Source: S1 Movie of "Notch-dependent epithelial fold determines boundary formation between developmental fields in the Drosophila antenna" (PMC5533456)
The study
The authors ask how neighbouring fields of cells are kept apart in the larval eye-antennal disc, a single-layered epithelium that forms much of the adult head. They focus on the A1 fold, a ring-shaped fold between the A1 antennal segment and the more distal segments.

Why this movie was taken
It is part of the basic description of cells during A1 fold formation, in discs dissected at late second instar and cultured ex vivo. Cells carry fluorescent Sqh, the regulatory light chain of non-muscle myosin II (Sqh-mCherry according to the matching figure), shown in greyscale. The upper left panel is labelled Folded, the upper right Non-folded. Below each is a plot of Sqh intensity (red, arbitrary units) and apical area (grey, square µm) against time in minutes; the full curves are already drawn in the first frame. The clock (h:min:s) runs from 00:00:00 to 01:20:36 over about 125 frames. There is no scale bar in the frames shown.

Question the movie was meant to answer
How do apical area and the amount and location of Sqh behave over time in folded and non-folded cells?

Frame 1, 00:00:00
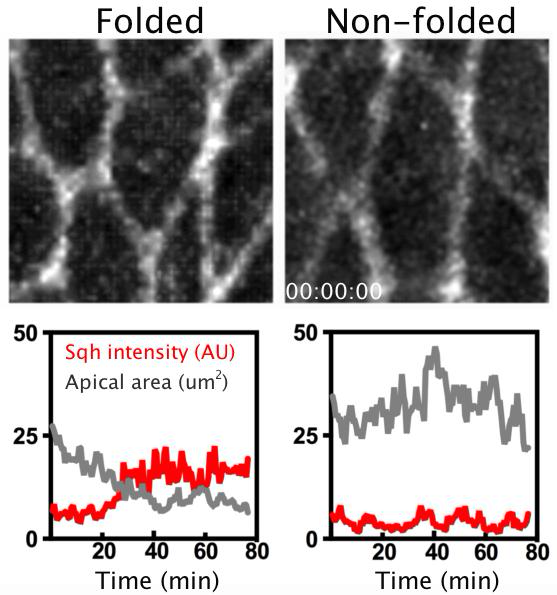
The eye-antennal disc is a single sheet of epithelial cells joined near their apical surfaces by adherens junctions, which are lined by actin and non-muscle myosin II. Sqh, myosin's regulatory light chain, shows where the motor sits and how much is there, though not whether it is phosphorylated and pulling. In other epithelia, myosin along the junctions tightens the cell's perimeter, while a medial-apical network pulls the junctions inward, often in pulses. If a cell shrinks its apex but keeps its volume, it becomes wedge-shaped, and a row of such cells can bend the sheet. The movie asks whether cells of the A1 fold do this while cells outside it do not, and which myosin pool is involved.

At time zero the two cells are still alike. Both have broad, open apices, about 27 µm² for the folded cell and 34 µm² for the non-folded one, and similarly low Sqh on the plots. Myosin is mainly junctional: Sqh outlines the borders unevenly, with denser patches at some vertices, and only faint specks lie over the folded cell's middle. The folded cell has therefore not yet built a strong medial network. Its plotted curves, already drawn in full, predict that its area and myosin will diverge.

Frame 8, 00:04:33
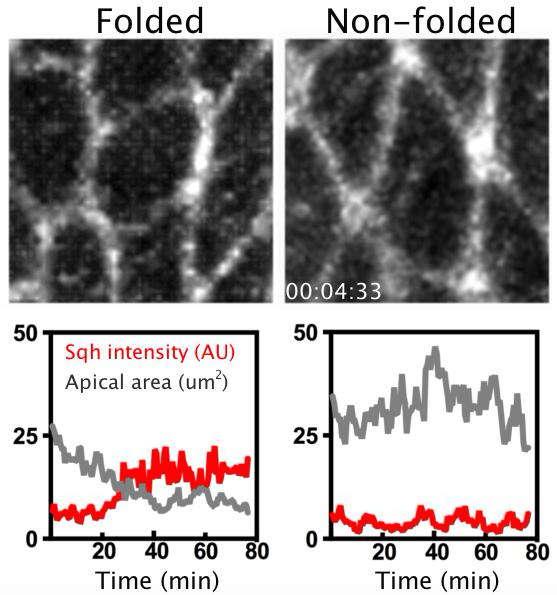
The folded cell has begun to shrink its apex before gaining myosin. Its plotted area falls from about 27 to roughly 21 µm² while Sqh stays near 6, and its tapered lower end becomes blunter and rounder. A small cluster of Sqh gathers over its middle at 00:00:39 and is gone by 00:01:18, so medial myosin can assemble briefly here but no lasting network is growing yet. Sqh remains junctional and uneven, strongest along one side border and weak along the upper and lower ones by 00:04:33. Existing junctional myosin may be tightening the perimeter, but neighbours pulling on the shared borders or a small change in focal plane could contribute.

Shrinkage alone does not yet separate the two cells: the non-folded apex also drops, to about 25 µm², as its Sqh climbs briefly to about 7 and brightens at several vertices. Its later curve recovers, so this is probably a reversible fluctuation. What should distinguish the folded cell is whether it holds its reduction.

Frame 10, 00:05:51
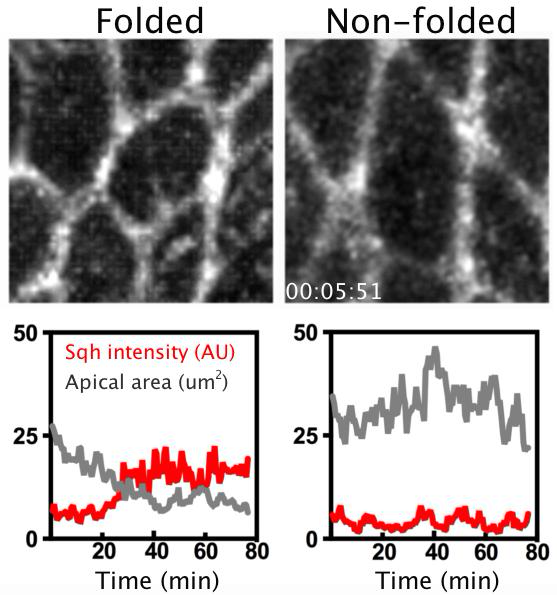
The folded cell still relies on myosin at its junctions and has not started the lasting rise in Sqh. A speck of Sqh appears over its middle around 00:05:12 and is gone by 00:05:51, when only faint signal reaches in from the lower border. Small myosin clusters may be assembling and dispersing without yet forming a stable medial network. A neighbour below shows a brighter patch inside its outline, so such clusters are not unique to this cell.

Sqh now outlines the folded cell almost completely, including the borders that looked weak before. Because neighbouring borders sharpen too and the plotted Sqh stays near 6, their earlier weakness was probably partly a focus effect. The plotted area, about 19 to 20 µm², fits slow early shrinkage.

In the non-folded cell, Sqh dims at the upper and side vertices, supporting a passing fluctuation in myosin. Its apex stays long and open, near a low point in its area curve.

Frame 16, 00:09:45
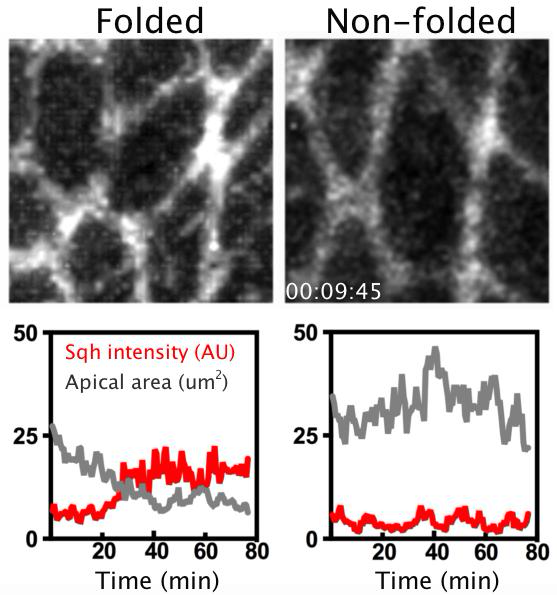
The folded cell changes shape more than it shrinks. Its rounded apex becomes a slanted, elongated one, while its plotted area stays near 18 to 20 µm² and Sqh remains low. Uneven tension along its borders, or pulling by neighbours, could reshape the apex this way without a net contraction.

Myosin is still junctional. The bright patch on the side border away from the tapered end spreads out and thins by about 09:06, then a thick, intense patch is back at 09:45 as the opposite border fades. Motor may be gathering on one junction, but a lower neighbour's borders brighten too, so a tilt or focus change may contribute. Specks near the lower border around 09:06 do not last, so there is still no stable medial network.

The non-folded cell keeps a broad apex, with Sqh softer along its borders. Its plotted area rebounds to about 32 µm² near 8 minutes and then dips again, supporting reversible fluctuation.

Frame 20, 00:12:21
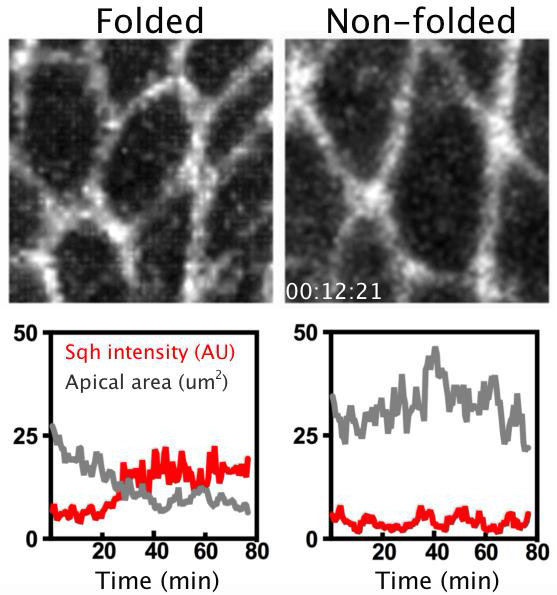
The folded cell has not locked in its contraction: its apex relaxes a little, then tightens again. Its plotted area rises to about 22 µm² near 11 minutes as Sqh dips to around 4, then falls back toward 18 µm² as Sqh recovers. The slow early shrinkage therefore has reversible fluctuations on top of it, perhaps as tension in this cell and its neighbours shifts.

Junctional myosin is being redistributed rather than steadily built up. The intense patch on the side border thins from 10:24 onward, and by 12:21 Sqh is more even, with a clearer arc along the upper border and a brighter lower vertex. That patch was thus a transient enrichment, or partly a focus effect. The apex holds only faint scattered specks, so there is still no medial network.

In the non-folded cell, the plotted area dips to about 25 µm² and Sqh recovers from its own low. Its borders and vertices sharpen after a blurred moment at 11:42, so focus may exaggerate that recovery.

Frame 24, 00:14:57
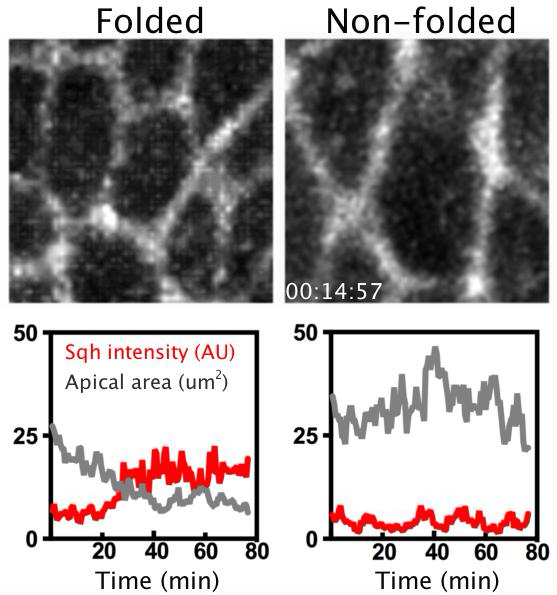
The folded cell is still remodelling its borders without a lasting rise in myosin. Its slanted oval apex becomes more compact and blunt-topped, while its plotted area stays near 16 to 18 µm² and Sqh at about 6 to 8.

Sqh thickens on the border facing the wedge-shaped neighbour by 13:00, then thins. By 14:57 that contact looks much shorter, and the folded cell's lower border runs almost straight into a border between neighbours, as if a cable under tension crossed several cells. Local junctional myosin may have shortened the contact, but the sharpest change comes within one 39-second step, so a focus or tissue shift could contribute, and no neighbour exchange is established. Faint signal over the middle around 13:00 does not persist, so a stable medial network is still absent.

The non-folded cell recovers to about 30 µm², supporting reversible fluctuation. Its Sqh remains junctional, concentrated around one side vertex; its upper border blurs, probably from focus.

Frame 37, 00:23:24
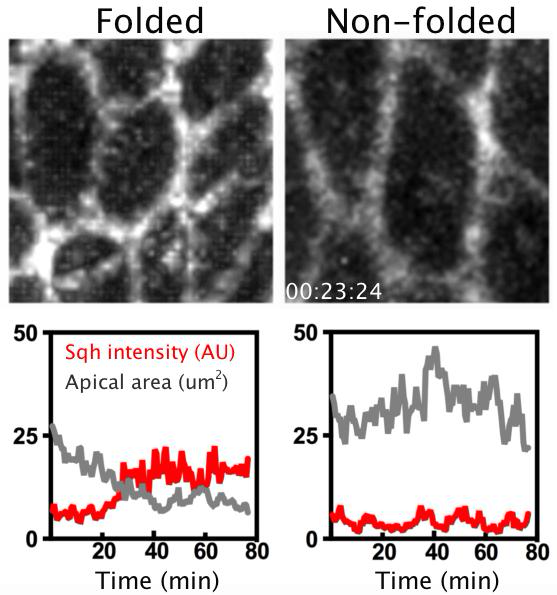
The folded cell is entering its lasting rise in myosin, at first mostly at its junctions. Its apex relaxes once more, with plotted area reaching about 21 µm² near 17 to 18 minutes while Sqh stays near 5 to 6. A bright medial cluster appears at 00:18:51, close to the widest point, and disperses within a step or two. The apex then shrinks toward 15 µm² as Sqh climbs to about 8 or 9. From 20:48 Sqh thickens on the border facing the elongated neighbours, forming a nearly continuous band by 22:06. Stronger junctional tension may help stop the apex from relaxing again, though myosin could also be concentrating as the perimeter shortens.

Faint Sqh reaches across the middle around 22:06, and scattered specks lie there at 23:24, perhaps the start of a medial pool but not yet a stable network. Lower neighbours brighten too, one with a bar across its apex, so the change may be regional.

The contact with the wedge-shaped neighbour looks longer again, so its earlier shortening was reversible.

The non-folded cell keeps a long, open apex fluctuating around 26 to 33 µm², while its junctional Sqh fades to about 3.

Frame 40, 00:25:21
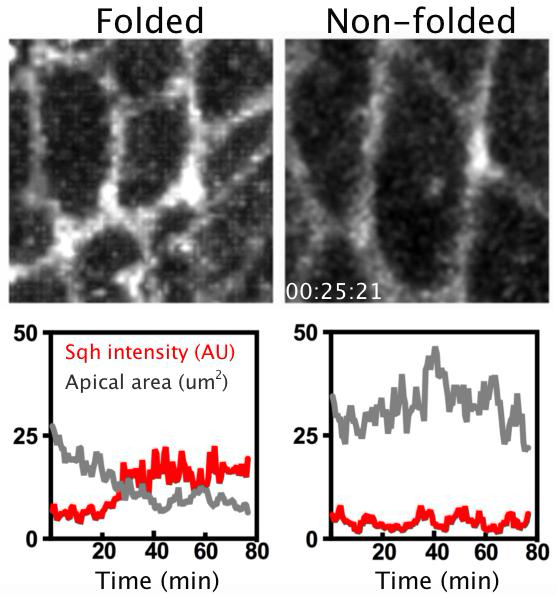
The folded cell is now concentrating its growing myosin at particular vertices while its apex keeps shrinking. On the plots, Sqh rises to about 10 and area slips toward 13 to 14 µm². The band on the border facing the elongated neighbours is still thick at 24:03. Sqh then gathers at its lower end, forming a large, intense wedge at that vertex by 25:21, and a second compact patch builds at the opposite lower corner. The apex becomes narrower and more angular, as if borders were pulled taut between these corners. Motor may be flowing along the junctions or being recruited locally, and some of the patch may belong to neighbours sharing the vertex.

The scattered specks over the middle thin out, so they were not yet the start of a stable medial pool. In the neighbour below, the bar across the apex also disappears, whereas another lower neighbour keeps bright patches inside its outline.

The non-folded cell stays long and open, with plotted area recovering above 30 µm². One side vertex brightens and a single speck appears over its middle, but overall Sqh remains near 3.

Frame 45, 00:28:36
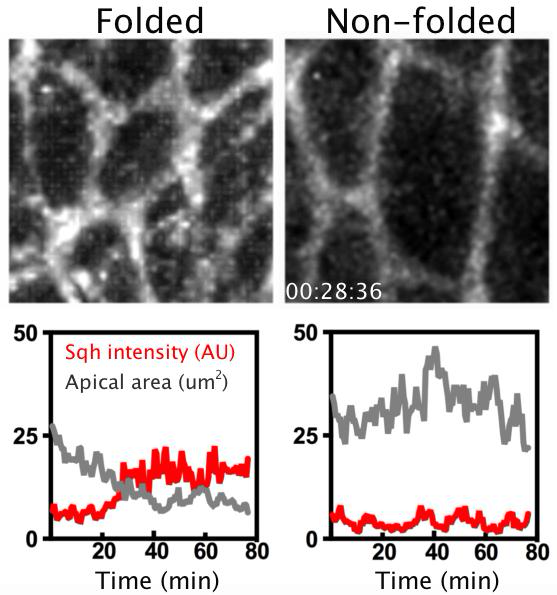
The folded cell keeps tightening while its myosin climbs gradually and changes place. The plots' time axis falls slowly behind the movie clock, by about a minute here, so at these frames the curves show area near 12 to 13 µm² and Sqh near 10; the sharp step in the curve comes just after 00:28:36.

The intense vertex wedge does not last. It merges into a band along the border facing the elongated neighbours at 26:00, is lost from the vertex by 26:39, and by 28:36 much of the signal extends below the cell along a border between neighbours, so part of it probably belonged to them. The apex tilts into a slanted oval that looks a little larger, and its borders become broader and more diffuse. Faint strands cross its lower half at 27:57 but leave only a weak haze, so a stable medial network is still not evident. Tension may be passing through the shared borders rather than building in one cell.

The non-folded cell widens to nearly 40 µm² by 28:36, with Sqh near 3 and mainly junctional, so its apex opens as the folded one closes.

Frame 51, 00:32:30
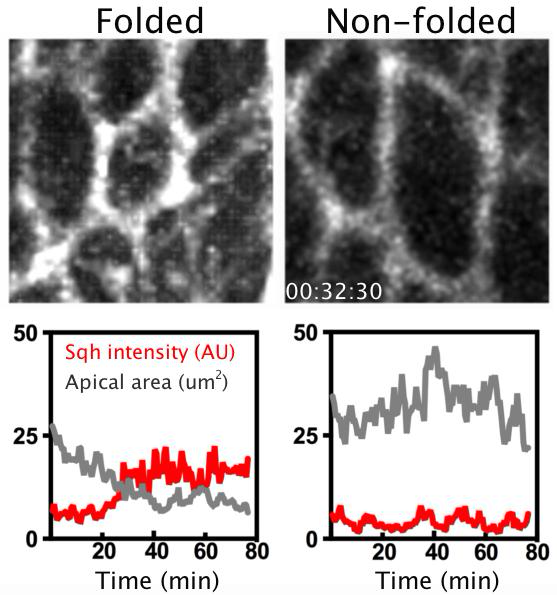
The folded cell gains myosin abruptly and tightens in the same two steps. Between 00:28:36 and 00:29:15 the Sqh signal along its border rises by about a quarter, while the surrounding cells barely change, so this is local recruitment or concentration rather than a field-wide brightening. Specks also fill much of the apex at 29:15. By 29:54 the apex is compact and round, and the plotted area dips to about 10 µm² as Sqh steps from about 10 to 17. Medial and junctional myosin may both take part in this contraction.

The gain does not lock the apex. Area rebounds to about 14 µm² near 31:12 with Sqh still near 15 to 16, then falls again. By 32:30 thick bands of Sqh face the large oval neighbour and the elongated neighbours, with a large wedge at one lower vertex. A faint curved strand crosses the middle at 32:30, but the earlier specks thinned within a step. The neighbour below repeatedly shows patches inside its outline, so medial myosin may be more persistent there.

The non-folded cell falls from nearly 40 µm² to about 26 and recovers above 30, with weak junctional Sqh near 3.

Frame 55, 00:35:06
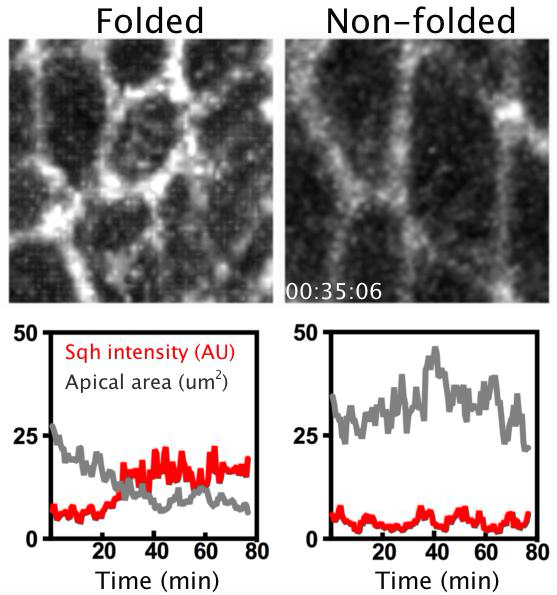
The folded cell keeps its raised myosin but moves it between junctions. At 33:09 Sqh is still heavy on the border facing the elongated neighbours; by 34:27 both side bands have thinned and the brightest signal runs along the lower border, forming an arc between the lower corners at 35:06. Plotted Sqh stays near 13 to 16 and area near 10 to 11 µm², so high myosin need not sit on one fixed junction to keep the apex small. The apex narrows through 34:27, then looks larger at 35:06, perhaps partly through a focus shift.

The strand across its middle is gone by 33:48. A faint mesh covers the apex at 35:06, still too weak and new to call a stable medial network. The lower neighbour's bright patch also disperses, weakening the earlier idea that its medial myosin is persistent.

The non-folded cell begins a myosin rise, from about 3 to 5 or 6, as one side vertex brightens at 35:06. Its apex stays long and open at about 32 to 36 µm², so this local enrichment has not constricted it.

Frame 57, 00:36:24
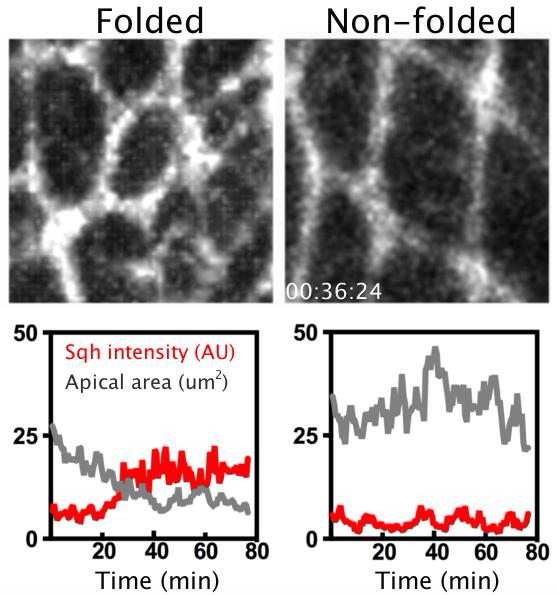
The folded cell keeps its myosin in the junctional belt and again fails to build a lasting medial network: the faint mesh over its apex at 35:06 thins by 35:45, and the middle is dark by 36:24. At 35:45 Sqh gathers into a thick band facing the large oval neighbour and a wedge at the opposite side corner, as the apex becomes a narrow, slanted oval. By 36:24 the oval is smoother and ringed by more even Sqh, while the wedge lies mostly outside it, so much of that myosin probably belongs to the elongated neighbours. Plotted area stays near 10 to 13 µm², suggesting that shifting junctional tension reshapes the apex more than it shrinks it.

The non-folded cell also concentrates Sqh at two side vertices by 35:45, then the patches spread into adjoining borders. Its apex stays broad, with plotted area near 30 µm², again showing that brief vertex enrichment is not enough for lasting constriction.

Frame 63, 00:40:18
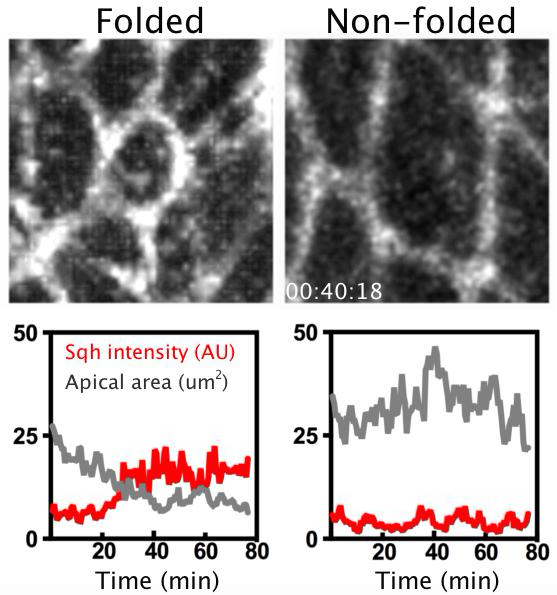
The folded cell rearranges its myosin into a fuller junctional belt before it tightens. Specks fill its apex at 37:03 and clear by 39:00. The belt thickens on the border facing the large oval neighbour at 38:21, surrounds most of the apex by 39:00, and becomes heaviest toward the elongated neighbours by 39:39. Plotted Sqh nevertheless dips from about 18 to 12 and only begins to recover at 40:18, so this looks more like redistribution than a net gain. Area slips from about 12 to 9 µm², and the apex turns angular, then small and round by 40:18, as expected if tension pulls on opposite sides and then evens out. A curved medial patch, clearer than most earlier ones, appears at 40:18, but one frame cannot show whether it lasts or helps constriction.

The non-folded cell does the opposite: its plotted area rises from about 29 to 43 µm² and its side borders bow outward. Its Sqh is still near 5 to 7, bright at two vertices, through most of this expansion, so lower junctional myosin does not explain it. Contracting neighbours may be stretching it.

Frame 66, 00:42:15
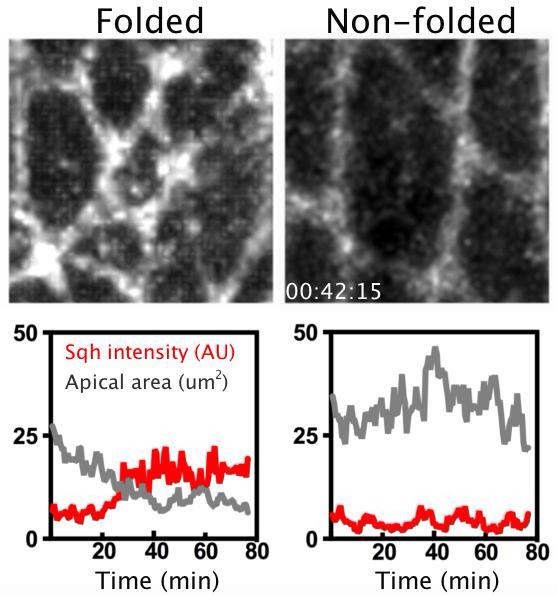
The folded cell contracts further, to about 7 µm² on its curve, as plotted Sqh surges from about 14 to 20. The myosin shifts between vertices and borders meanwhile, so a small apex does not depend on any one fixed myosin cable. The curved medial patch at 40:18 is gone by 40:57, when the middle is dark and Sqh sits at the corners of an angular apex. That patch was therefore transient, not the start of a lasting network. By 41:36 the apex tapers between bands on both sides. By 42:15 it is narrower, with specks and a short strand over its lower half and heavy Sqh toward the elongated neighbours, some of which is probably theirs. Medial myosin may assemble in brief pulses, but the strand is too new to judge.

The non-folded cell is at its widest, near 46 µm², while its Sqh falls from about 6 to 4 and its borders grow fainter, partly through focus. The loss of signal comes after most of the widening, so it may follow from myosin being spread along a longer perimeter rather than cause the cell to open.

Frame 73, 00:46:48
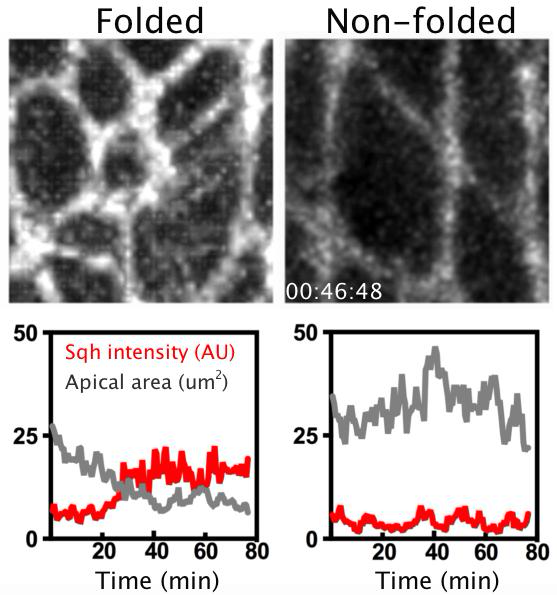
The folded cell holds one of the smallest apices it has reached while myosin keeps cycling around its junctional belt. The strand over its lower half disperses by 42:54, so it was another brief medial cluster. Sqh forms a thick band facing the elongated neighbours, breaks into a vertex patch at 43:33 as the apex turns angular, and thickens there again by 44:12. By 45:30 the apex is rounder, with patches around its corners. A bright mesh fills it at 46:09 as that band weakens, the strongest medial episode so far, but at 46:48 the centre is dark again inside a heavy ring, with haze only near the upper border. Medial myosin may pulse briefly, or focus may have shifted. Plotted area stays near 6.5 to 7.5 µm² as Sqh swings between about 15 and 21, so the contracted state survives sizeable changes in myosin.

The non-folded apex comes down from its peak, toward roughly 35 µm², while its upper end narrows beside a sharper oblique border. Sqh stays low and junctional, so this shrinkage lacks a strong myosin build-up.

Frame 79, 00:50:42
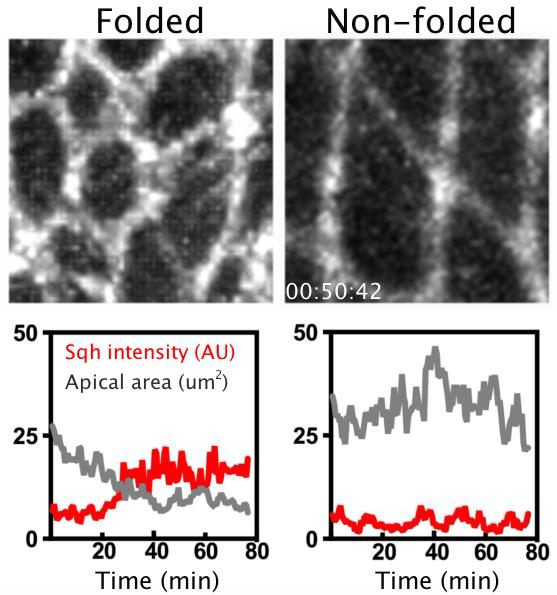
The folded cell relaxes partway as its myosin falls. Its tiny apex at 46:48 widens by 48:06 as the heavy ring thins, narrows at 49:24 when thick Sqh returns toward the elongated neighbours, then becomes a broader oval by 50:42. Plotted area rises from about 7 to 11 µm², while Sqh falls from about 20 at its last peak to 14 or so, with a brief rebound between. By 50:42 the belt has broken into patches at vertices and on the border facing the large oval neighbour. Less motor, or gaps in the belt, may let the perimeter yield; contracting neighbours may also stretch it, since the large oval neighbour looks narrower. The same myosin spread over a wider apex would lower the reading too. Haze over the apex at 47:27 clears by 48:06, again leaving no lasting medial network.

The non-folded cell has another brief junctional rise, with Sqh reaching about 6 as its side borders and one vertex brighten. Its lower half looks slightly narrower, but its plotted area stays above 30 µm², far from the folded cell's contracted state.

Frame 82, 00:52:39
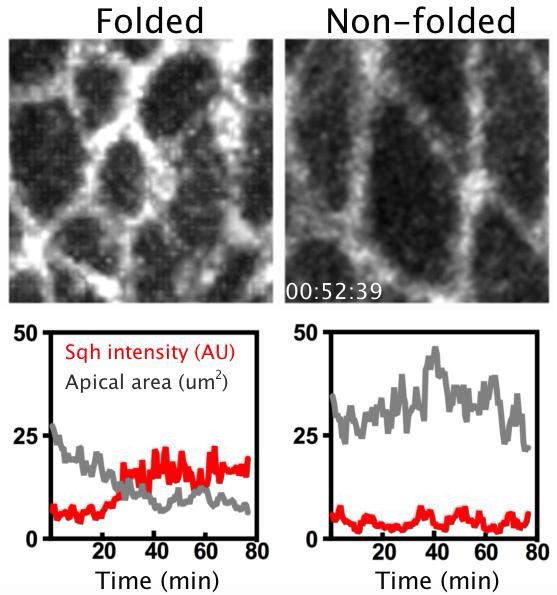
The folded cell tightens again as its myosin recovers, reversing the partial relaxation. Its apex is widest around 52:00, near 11 µm² on its curve. Within one step the broken patches even out, and by 52:39 Sqh forms a thick band around the tapered upper end, branching into borders between the upper neighbours. The apex becomes a narrow teardrop; plotted area drops toward 9 µm² as Sqh climbs from about 14 toward 20. This fits either more junctional tension or a more continuous belt. The large oval neighbour widens meanwhile, so the two cells may be trading area across a shared border, though a focus shift may contribute. A mesh of specks over the apex at 52:00 mostly clears within one step, another brief medial signal.

The non-folded cell holds its small rise in Sqh, near 6 to 7, junctional and strongest at one side vertex. Its plotted area stays around 33 to 36 µm², so that much myosin does not produce a lasting constriction.

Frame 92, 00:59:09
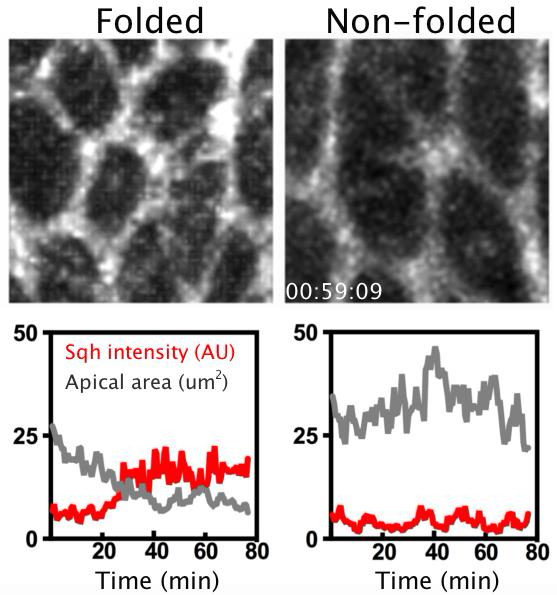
The folded cell first holds its tight apex through a myosin peak, then relaxes partway as the myosin falls. Plotted Sqh peaks near 20 around 53 minutes and declines to about 12 to 14, while area stays near 8 to 9 µm² until about 57 minutes and then rises to about 11. Motor level and apical size move in opposite directions again, as expected if junctional tension holds the apex small, although myosin spread over a wider apex would also read lower. Sqh specks fill the small apex at 53:57 and thin unevenly through 55:54, longer than most earlier medial signals. By 57:12 the belt is thinner and the apex is a wider slanted oval, and by 59:09 its middle is dark. This medial episode preceded relaxation rather than lasting constriction, although a focus shift could have added to the haze.

The non-folded cell loses its small myosin rise, from about 7 to 4. Its area dips to about 28 µm² near 55 minutes and recovers above 30. Sqh stays clustered at one side vertex, and a tongue reaches partway into the apex at 53:57 and again at 59:09. The upper oblique border fades, probably partly through focus, so the tongue may be medial myosin or a tilted junction.

